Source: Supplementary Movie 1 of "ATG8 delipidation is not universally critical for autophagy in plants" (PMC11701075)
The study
The authors ask what role removal of the lipid anchor from the autophagy protein ATG8 (delipidation, done by the protease ATG4) plays in plant autophagy, using mutants, inhibitors and fluorescent ATG8 markers.

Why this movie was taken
It tests chemical inhibition of ATG4 alongside the genetic mutants. It shows mesophyll cells in true leaves of one-month-old wild-type Arabidopsis thaliana expressing EosFP-ATG8E ΔC (green), a truncated ATG8 that can be lipidated without ATG4 processing but needs ATG4 for delipidation. Three panels, left to right: AZD/ConA, AZD/ConA/NEM, AZD/ConA/IAM. AZD8055 (5 µM) induces autophagy; concanamycin A (0.5 µM) raises vacuolar pH, so material delivered to the vacuole is preserved. NEM (10 mM) and IAM (1 mM) are cysteine protease inhibitors that block ATG4. Leaves were infiltrated while attached to the plant and imaged 24 h after treatment start by confocal time-lapse. Scale bar 20 µm. The frame interval is not stated and no clock is printed.

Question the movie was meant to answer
How does the EosFP-ATG8E ΔC signal in leaf cells, including any puncta in the vacuoles, compare with and without ATG4 inhibitors?

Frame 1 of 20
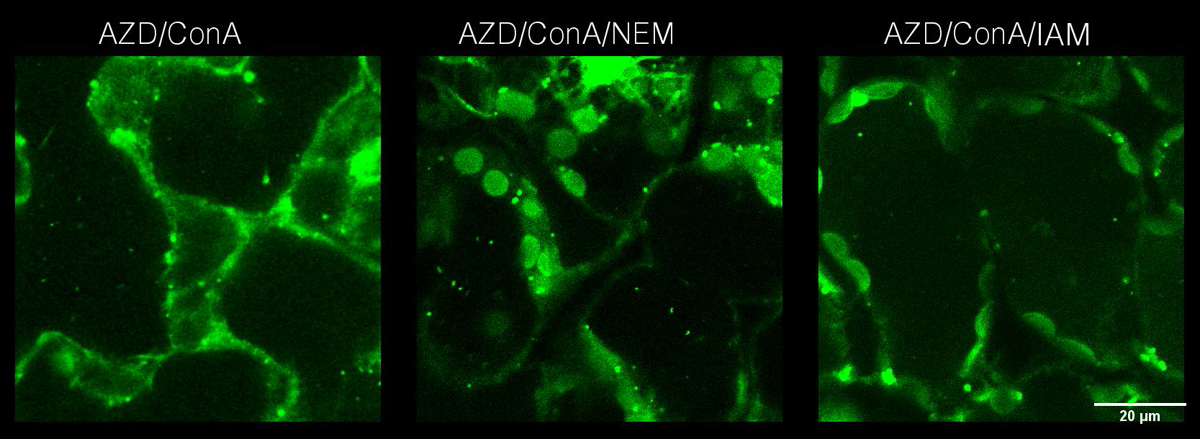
These are mesophyll cells, each a thin layer of cytoplasm and chloroplasts around a huge central vacuole. In autophagy, ATG8 is attached to the lipid PE on a growing phagophore, which closes into an autophagosome and fuses with the vacuole, releasing an autophagic body with ATG8 still on its inner membrane. ATG4 normally trims new ATG8 and later cuts it off lipid. The ΔC reporter skips the trimming, so the inhibitors should mainly test delipidation, although NEM and IAM alkylate many other thiol proteins, and the enzymes that attach ATG8 to PE, ATG7 and ATG3, also work through catalytic cysteines [PMC12005411]. AZD drives autophagy by inhibiting TOR, and ConA keeps delivered bodies from being degraded.

After 24 h, all three leaves hold ATG8E puncta in the cytoplasm. Without inhibitor, the reporter is also diffuse through the cytoplasm, with many small cortical puncta, faint specks within the large vacuolar areas and one bright body inside a rounded dim compartment about 12 µm across, probably a small vacuole or vacuolar lobe. With NEM or IAM, sparse puncta also lie in the vacuolar areas, so delivery is probably not abolished; free movement there would support a vacuolar location. Lens-shaped or round bodies about 5 µm across are most likely chloroplasts, whose signal may be autofluorescence rather than ATG8. The NEM leaf also has a disordered, saturated patch, possibly a damaged cell.

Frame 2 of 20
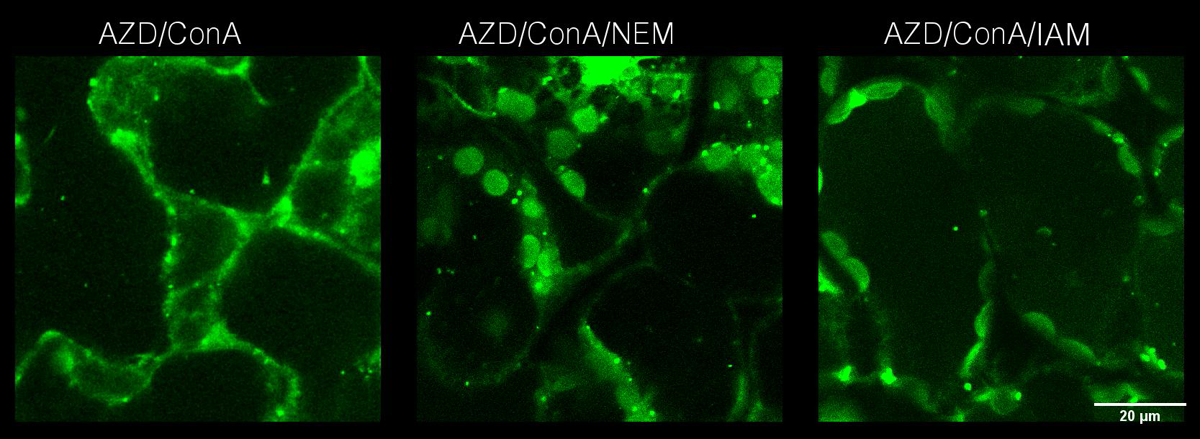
Small ATG8E bodies inside the vacuolar areas are mobile in all three leaves, while the chloroplasts and cell borders hold still, so the tissue has not simply shifted. In the NEM leaf, most of the specks seen earlier within the dark lumens are gone from their places, though one at the far left stays. In the IAM leaf, the three clearest specks have vanished and others appear elsewhere in the large vacuolar areas. This turnover fits autophagic bodies drifting in vacuolar sap and passing through the thin optical section, which strengthens the case that delivery continues or has already occurred despite the inhibitors. One interval cannot link individual bodies or exclude cytoplasm just above or below the plane.

Without inhibitor, a few faint specks also change position, and the body in the small rounded compartment dims in place, probably leaving focus. A cone-shaped body stays put and is probably attached to a cytoplasmic strand. Nearby, a large punctum leaves the cytoplasmic edge and a thin process now shows where it was, probably a transvacuolar strand along which cytoplasm streams. Its loss from view is not evidence of fusion with the vacuole. The diffuse reporter dims by only 2–3%, no more than bleaching or a slight focus change would give.

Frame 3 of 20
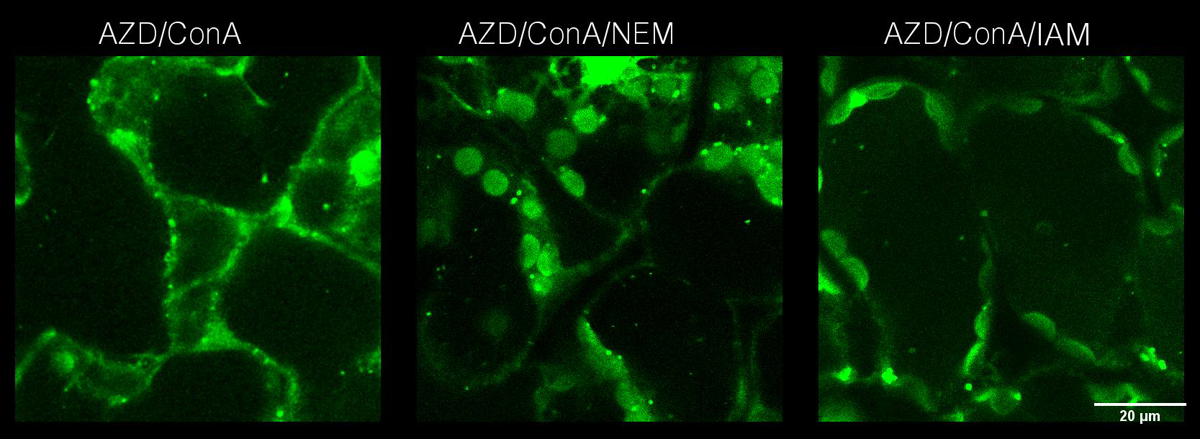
Two populations of ATG8E structures are separating by how freely they move. In the NEM leaf, a bright pair beside the chloroplasts and a punctum on the cytoplasmic layer near a cell junction hold their places. They are probably autophagosomes or ATG8 clusters held in thin, slow cytoplasm, though stalled or aggregated material would look the same. Small specks in the dark lumens again turn over, and one reappears only a micrometre or two from an earlier speck. If it is the same body, that fits slow drift in vacuolar sap. In the IAM leaf, the brightest lumenal speck gives way to a fainter one 2–3 µm off, others appear, and its cortical clusters stay.

Without inhibitor, the body in the small rounded compartment sharpens and brightens about 2 µm from its last place, as bright as many in the inhibited leaves. This looks like delivered material drifting back into focus. At the cortex, one large punctum lies about 2.5 µm nearer its neighbour, consistent with streaming, while the diffuse reporter persists.

Around the saturated patch in the NEM leaf, a bright elongated body changes position and strands re-form between vacuole-like spaces. This could be residual streaming or passive motion in an injured cell, so viability remains open.

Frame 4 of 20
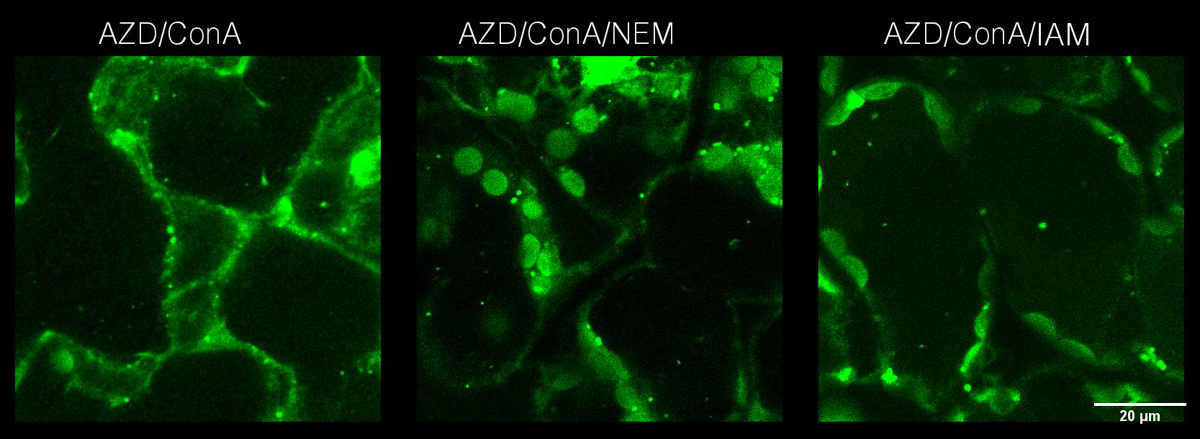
Delivered ATG8E material keeps moving through the vacuolar lumens despite both inhibitors. In the IAM leaf, a bright round body now lies in the middle of a large vacuolar area, far from any cytoplasmic edge. A faint, broad arc about 3 µm across had marked the same place since the start, so this is most likely one body rising into the optical section rather than forming there. In the NEM leaf, the brightest lumenal speck stays within half a micrometre but dims, while a second, crescent-shaped body appears 5–6 µm away. The crescent resembles the earlier IAM arc, so it is probably a compact body slightly out of focus rather than a curved membrane.

Without inhibitor, the body in the small rounded compartment stays bright and shifts less than 1 µm, and faint specks change in the large vacuolar areas. Two large cortical puncta draw closer together as one shifts about 1.5 µm along the cytoplasm, a small step consistent with streaming or jostling; they remain separate. The cone-shaped body holds its place, so not every spot in a dark area is free in vacuolar sap. Few mobile lumenal bodies are visible here, but one plane cannot establish that delivery differs.

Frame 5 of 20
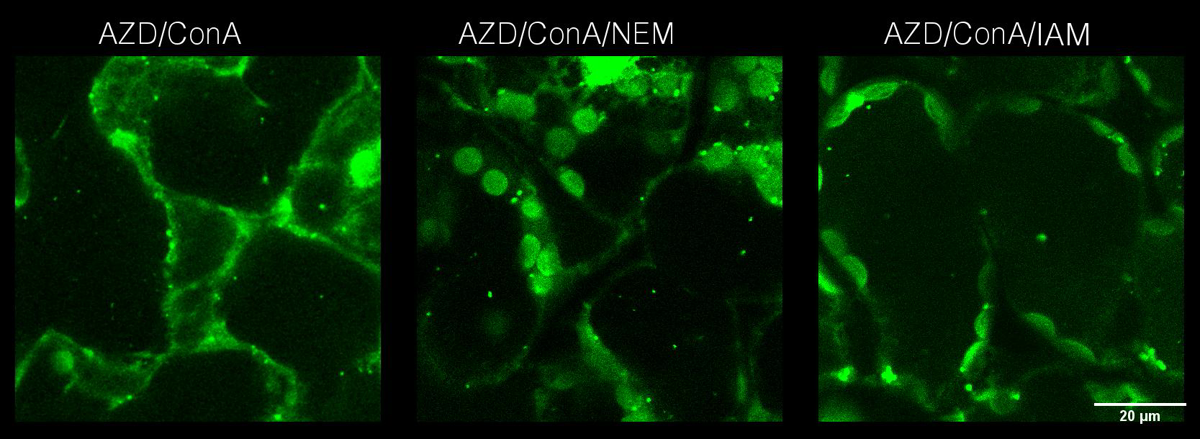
Vacuolar ATG8E material can now be followed more convincingly. In the IAM leaf, the bright round body stays within the large vacuolar area but shifts about 2–3 µm, while nearby chloroplasts barely move. This looks like one body drifting, supporting an autophagic body free in vacuolar sap rather than one fixed to cytoplasm. In the NEM leaf's right-hand vacuolar area, the crescent is replaced by a compact bright body about 3 µm away, as expected if it has come into focus, and the neighbouring speck brightens within 1 µm of its last place.

Not every NEM speck is free: two at the far left hold position over dark space and may be tethered or in cytoplasm grazing the section. The pair beside the chloroplasts also stays, while strands near the saturated patch rearrange again without settling its viability.

Without inhibitor, the bright body in the small rounded compartment barely moves. The thin process near the upper cytoplasm remains in place but fainter, consistent with a strand slipping slightly out of plane. The diffuse reporter and most cortical puncta persist; the image cannot separate lipidated from soluble ATG8E.

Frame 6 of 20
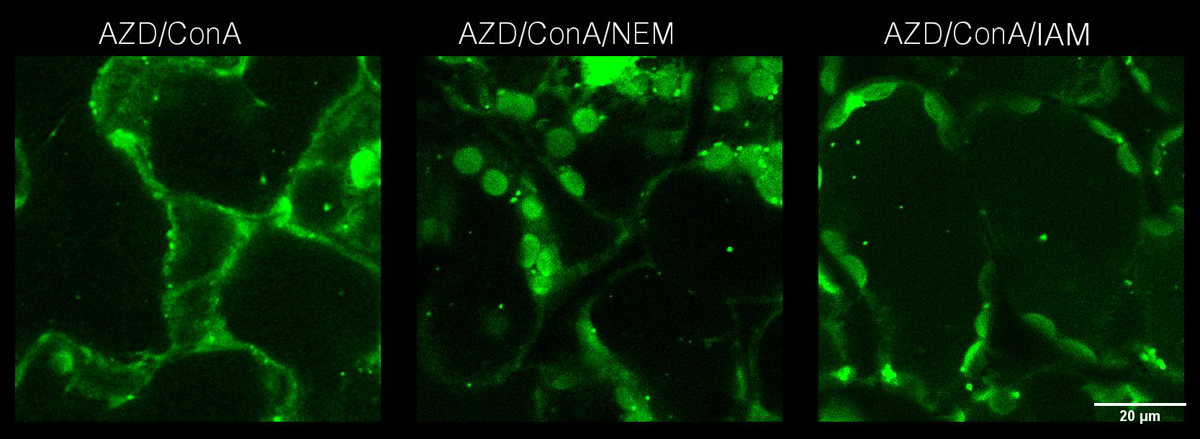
Vacuolar bodies are also mobile without inhibitor. In the AZD/ConA leaf, a faint speck below the fine cytoplasmic strand disappears and two appear about 7 µm away, while the cone-shaped body and strand stay put. This looks like free material crossing the optical section beside anchored cytoplasm. Most of it is small and faint, but the body in the small rounded compartment remains as bright as the main bodies in the inhibited leaves and shifts about 1 µm. Mobile delivered ATG8E, including bright bodies, is therefore probably not unique to the inhibited leaves. At the cortex, one of two neighbouring puncta slides nearly 2 µm toward the other without merging, consistent with cytoplasmic movement.

In the IAM leaf, the bright lumenal body barely moves this time, while specks change around it. It was displaced earlier, so its motion is uneven and stillness over one interval does not prove tethering. In the NEM leaf, the brightest right-hand speck shifts about 3 µm if it is the same body. The two far-left specks again hold within about 0.2 µm while other specks in the same vacuolar area turn over, which strengthens the case that they are tethered or cytoplasmic. Cytoplasmic ATG8E otherwise looks unchanged.

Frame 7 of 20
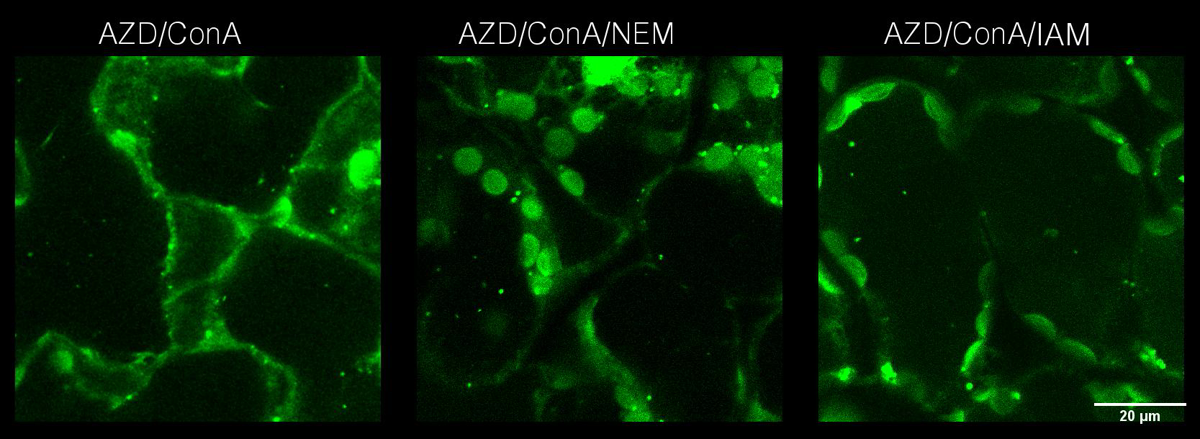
Vacuolar ATG8E bodies keep crossing the optical section. In the IAM leaf, the bright round lumenal body is replaced by a faint, broader smudge about 2 µm away. If this is the same body, it has most likely drifted partly out of focus; lysis is less likely with ConA present, but this single plane cannot exclude it. The brightest right-hand body in the NEM leaf gives way to a very faint ring 2–3 µm from its last place, which also fits loss of focus. A new bright punctum beside the cytoplasmic edge, some 15 µm away, is therefore probably a different body.

Without inhibitor, the bright body in the small rounded compartment shifts about 1.5 µm and stays compact. The faint pair of lumenal specks seen last time is gone and others appear, one beside the cone-shaped body, which again stays put with the fine strand. At the cortex, only one of the two approaching puncta remains clear, and it is not obviously brighter. The other may have moved along the cytoplasm or left focus, so this does not show fusion with its neighbour or with the vacuole. The diffuse reporter persists.

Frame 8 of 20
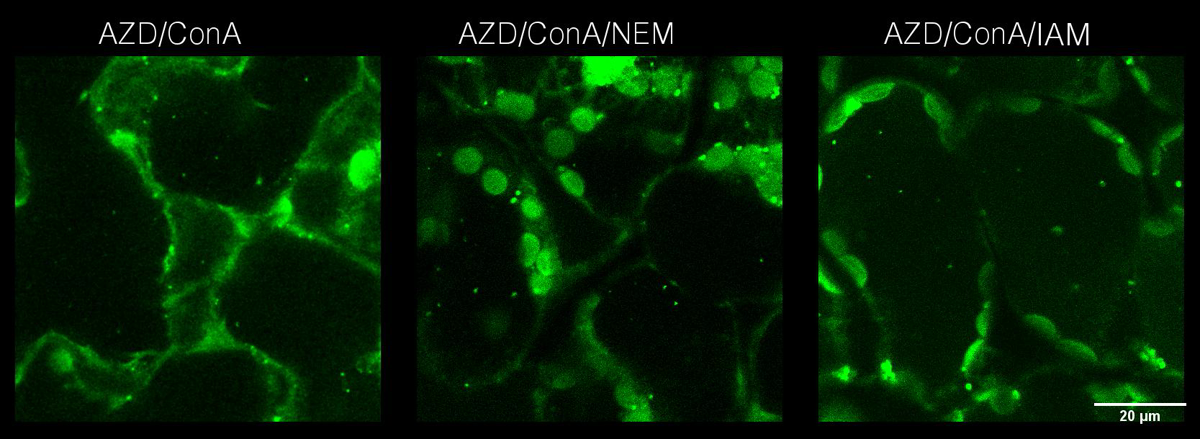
Delivered ATG8E material keeps moving in the inhibited leaves, and the IAM leaf helps settle a doubt from last time. The faint smudge in its large vacuole is replaced by a brighter, more compact body, still crescent-shaped, only about 1–2 µm away. This fits one autophagic body drifting out of focus and back, which makes lysis in the previous interval less likely.

In the NEM leaf, the bright punctum beside the cytoplasmic edge is gone, and two bright specks about 4 µm apart now lie roughly 7 and 11 µm away, just inside the dark lumen. They could be two bodies that had been touching and drifted apart, but new arrivals from another depth would look the same. A separate elongated body now brightens on the thin cytoplasmic strand beside them. None of this captures an autophagosome fusing with the vacuole, since strand cytoplasm lies so close by. Another bright speck appears in the neighbouring vacuolar area.

Without inhibitor, the bright body leaves the small rounded compartment from view, most likely by moving out of the section, since its motion there had been free and ConA slows breakdown; lysis cannot be excluded. Faint lumenal specks in the large vacuole again turn over while the diffuse reporter persists.

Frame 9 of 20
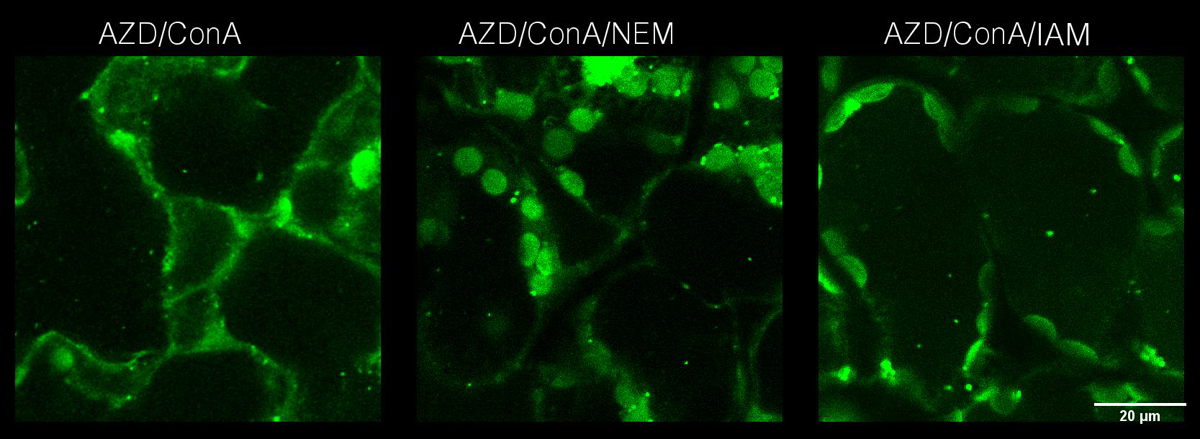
The mobile ATG8E bodies keep exchanging through the optical section, and the IAM leaf still offers the best continuity. Its large vacuole again holds a compact body, now about 2 µm from the last position. If it is the same one, uneven drift in vacuolar sap continues, and there is no sign of breakdown with ConA present.

In the NEM leaf, the two specks just inside the lumen are gone. A short, elongated body lies 2–3 µm from where a similar one sat on the cytoplasmic edge, and a nearby thin strand has shifted. It could be cytoplasmic ATG8E carried by streaming, or one of the lost specks, so I would not count it as vacuolar. The paired puncta beside the chloroplasts stay put, as expected for cytoplasmic structures.

Without inhibitor, a small lumenal speck brightens into view and cytoplasmic strands between the cells reshape slightly, probably through streaming. The diffuse reporter persists there.

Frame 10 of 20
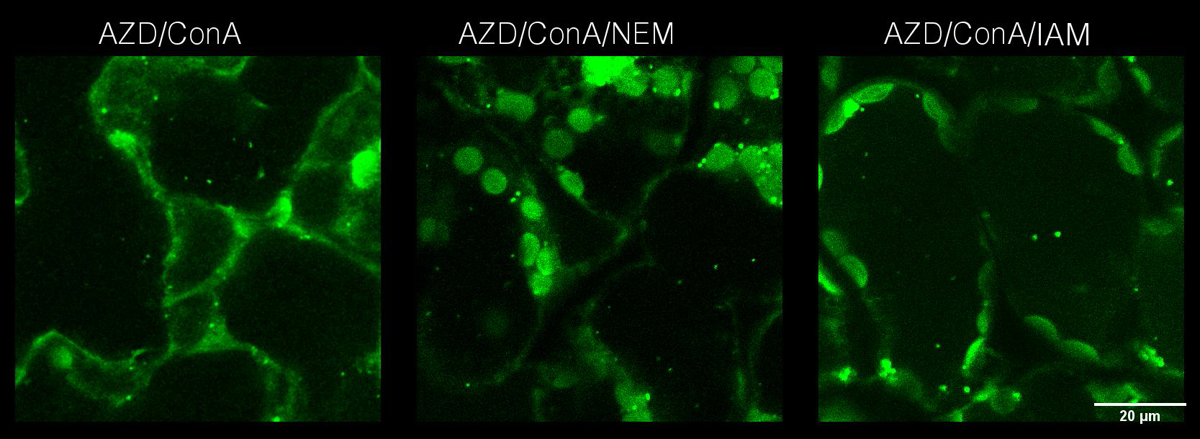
Vacuolar delivery without inhibitor now looks less sparse than single planes had suggested. In the AZD/ConA leaf, the upper vacuolar area goes from one clear mobile speck to at least four, while the cone-shaped body and fine strand hold still. That fits pre-existing autophagic bodies drifting into the section; a burst of fusion is neither shown nor needed to explain it. Counts in one frame are therefore a poor measure of delivery. At the cell's outer corner, a bright cortical punctum disappears while its neighbours persist, probably carried out of plane by cytoplasmic movement.

In the IAM leaf, two similar bodies about 5 µm apart now lie where one was, roughly 1.5 and 3.5 µm from its former position. Either could be the earlier body, so following one body through this vacuole is no longer secure. Splitting cannot be excluded, but a second body drifting in is simpler.

In the NEM leaf, the elongated edge body is replaced by a smaller, rounder punctum about 2 µm away and its strand dims, consistent with shifting cytoplasm or a change of focus. The two far-left specks are still in their original places, now fainter, so they are unlikely to be free in the sap.

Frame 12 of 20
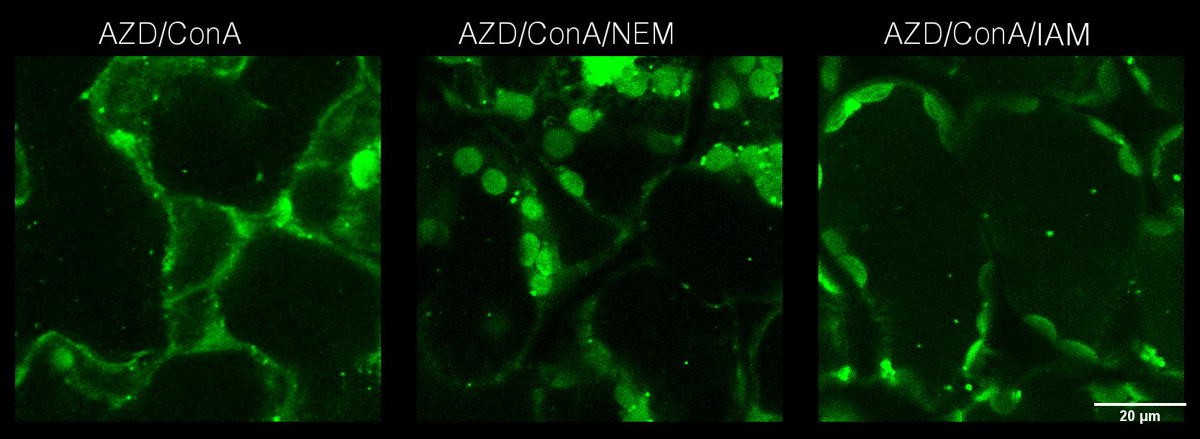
The tissue's recorded history stops here: the images after frame 10 are the earlier ones replayed in reverse. Frame 11 repeats frame 10, and frame 12 is identical to frame 9 in all three leaves, down to every speck and the background noise. The living cells therefore did not undo the last changes.

In the AZD/ConA leaf, the return of the outer-corner cortical punctum is not cytoplasm bringing it back into focus, and the drop from at least four vacuolar specks to one is not bodies leaving the section or being degraded. In the NEM leaf, the reappearance of the strand with its elongated body is not fresh streaming. In the IAM leaf, the change from two bodies to one is neither merging nor departure. The slight recovery of diffuse reporter is likewise not new synthesis or delipidation.

This interval adds no evidence on delivery. The explanations offered for the forward step, focus change and cytoplasmic movement, are neither strengthened nor weakened.

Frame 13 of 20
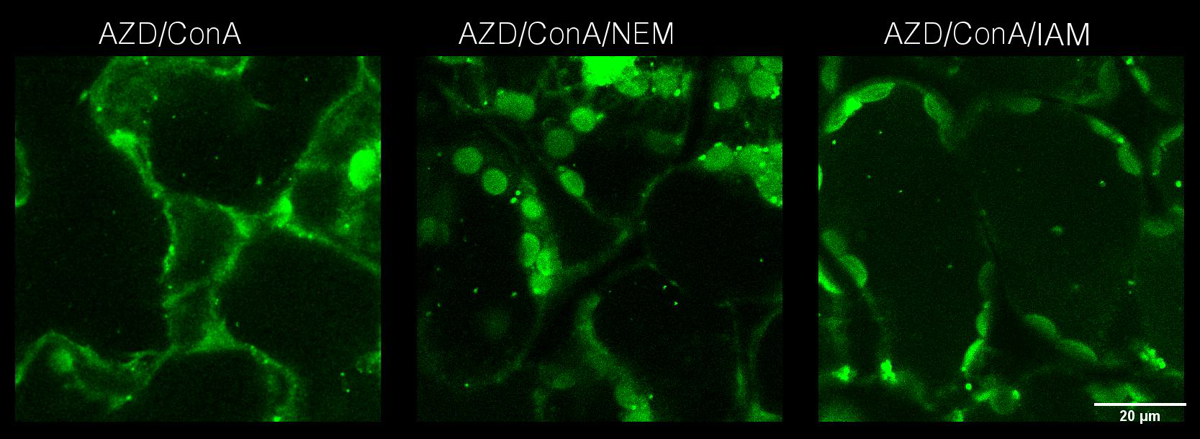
Nothing new happens in the cells here: frame 13 is identical to frame 8, so the step from frame 12 is the earlier step from 8 to 9 shown backwards. In the IAM leaf, the lumenal body's change from compact to fainter and crescent-shaped is the reverse of its recorded return to focus, and cannot count as a second independent case of defocus or as a hint of lysis.

In the NEM leaf, the strand did not fade and then bring two puncta beside its tip. In the recorded order, the two puncta just inside the dark lumen came first and then left view, while the elongated body on the strand lay 2–3 µm farther along and the strand became visible across the gap. Whether those puncta were vacuolar or cytoplasmic stays open, and neither direction shows fusion or release.

The pair beside the chloroplasts looks unchanged, but a replayed image adds nothing to its persistence. The same holds for the specks that change places without inhibitor and for its diffuse reporter.

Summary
AZD-driven autophagy attaches ATG8E to phagophores. Completed autophagosomes fuse with the vacuole and release autophagic bodies, which ConA preserves. The ΔC reporter bypasses ATG4 processing, so ATG4 inhibition should mainly block delipidation. The movie samples one period 24 h into treatment, without a clock. Only frames 1–10 are independent: frames 11–20 are the same images in reverse, so returning specks and strands there are playback, not biology.

All three leaves hold cytoplasmic puncta and mobile specks in the vacuolar areas. In the IAM leaf, one vacuolar site shows a broad arc (frames 1–3), a compact bright body (4–6), a crescent (7–8) and a compact body again (9), probably one body drifting through focus; two lie there at frame 10. In the NEM leaf, lumenal specks turn over while the pair beside the chloroplasts and two far-left specks stay fixed. Without inhibitor, a bright body moves within a small rounded compartment (frames 1–7) and is gone at 8, and small specks reach at least four in one vacuolar area at frame 10. From frames 1 to 10 the cytoplasmic signal falls by about 24% without inhibitor, 14% with NEM and 7% with IAM, most simply by bleaching, with focus a possible contributor. No fusion, lysis or delipidation was captured.

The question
Partly answered. Mobile ATG8E puncta occupy the vacuolar areas with and without inhibitors, so the inhibitor treatments did not prevent these bodies from being present; the movie shows no requirement for ATG4 activity in delivering this reporter. Clear lumenal puncta are about equally dense, near 1.5 per 1,000 µm² in each leaf, while the brightest are about twice as frequent with either inhibitor (0.9 against 0.4). That difference is weak: it rests on one field each, repeated views of the same bodies and unknown display scaling. Diffuse cytoplasmic reporter is more prominent without inhibitor; with NEM or IAM, puncta and chloroplast-like bodies dominate. That fits less recycling of ATG8E from membranes, but expression, cell health and optical plane could also differ. No demonstrated ATG4 block, no vacuolar membrane marker and possible delivery before inhibition took hold prevent a firm conclusion.

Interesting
1. ATG8E puncta stay beside chloroplasts, including the NEM pair and IAM clusters (frames 1–10). They could be autophagosomes at contact sites, ATG8 on damaged plastids, or aggregates. Persistence is clear; identity is uncertain. Chloroplast-envelope and ATG5 markers, electron microscopy, and a lipidation-deficient ATG8 would separate these.

2. Lumenal bodies persist in 10 mM NEM, which in other cells inactivates the SNARE-recycling factor NSF [PMC1156879]. ATG7 and ATG3 also attach ATG8 to lipid through catalytic cysteines [PMC12005411], so a thiol blocker might stop new lipidation as well as delipidation. Bodies may have arrived before NEM acted, or these steps may tolerate it. I have low confidence in either. Photoconverting cytoplasmic EosFP at different times after NEM, with a tonoplast marker and viability dye, would date delivery and check the saturated patch.

3. The most conspicuous IAM body is not clearly larger than an uninhibited one: in focus it measures about 1.0–1.4 µm across, against 1.0–1.2 µm for the body in the control's rounded compartment, while small specks are mostly 0.6–0.9 µm in all leaves. ATG8E retained on membranes could still make more bodies bright, but I have low confidence. Calibrated volume imaging with atg4 mutants and ATG4 rescue would test it.

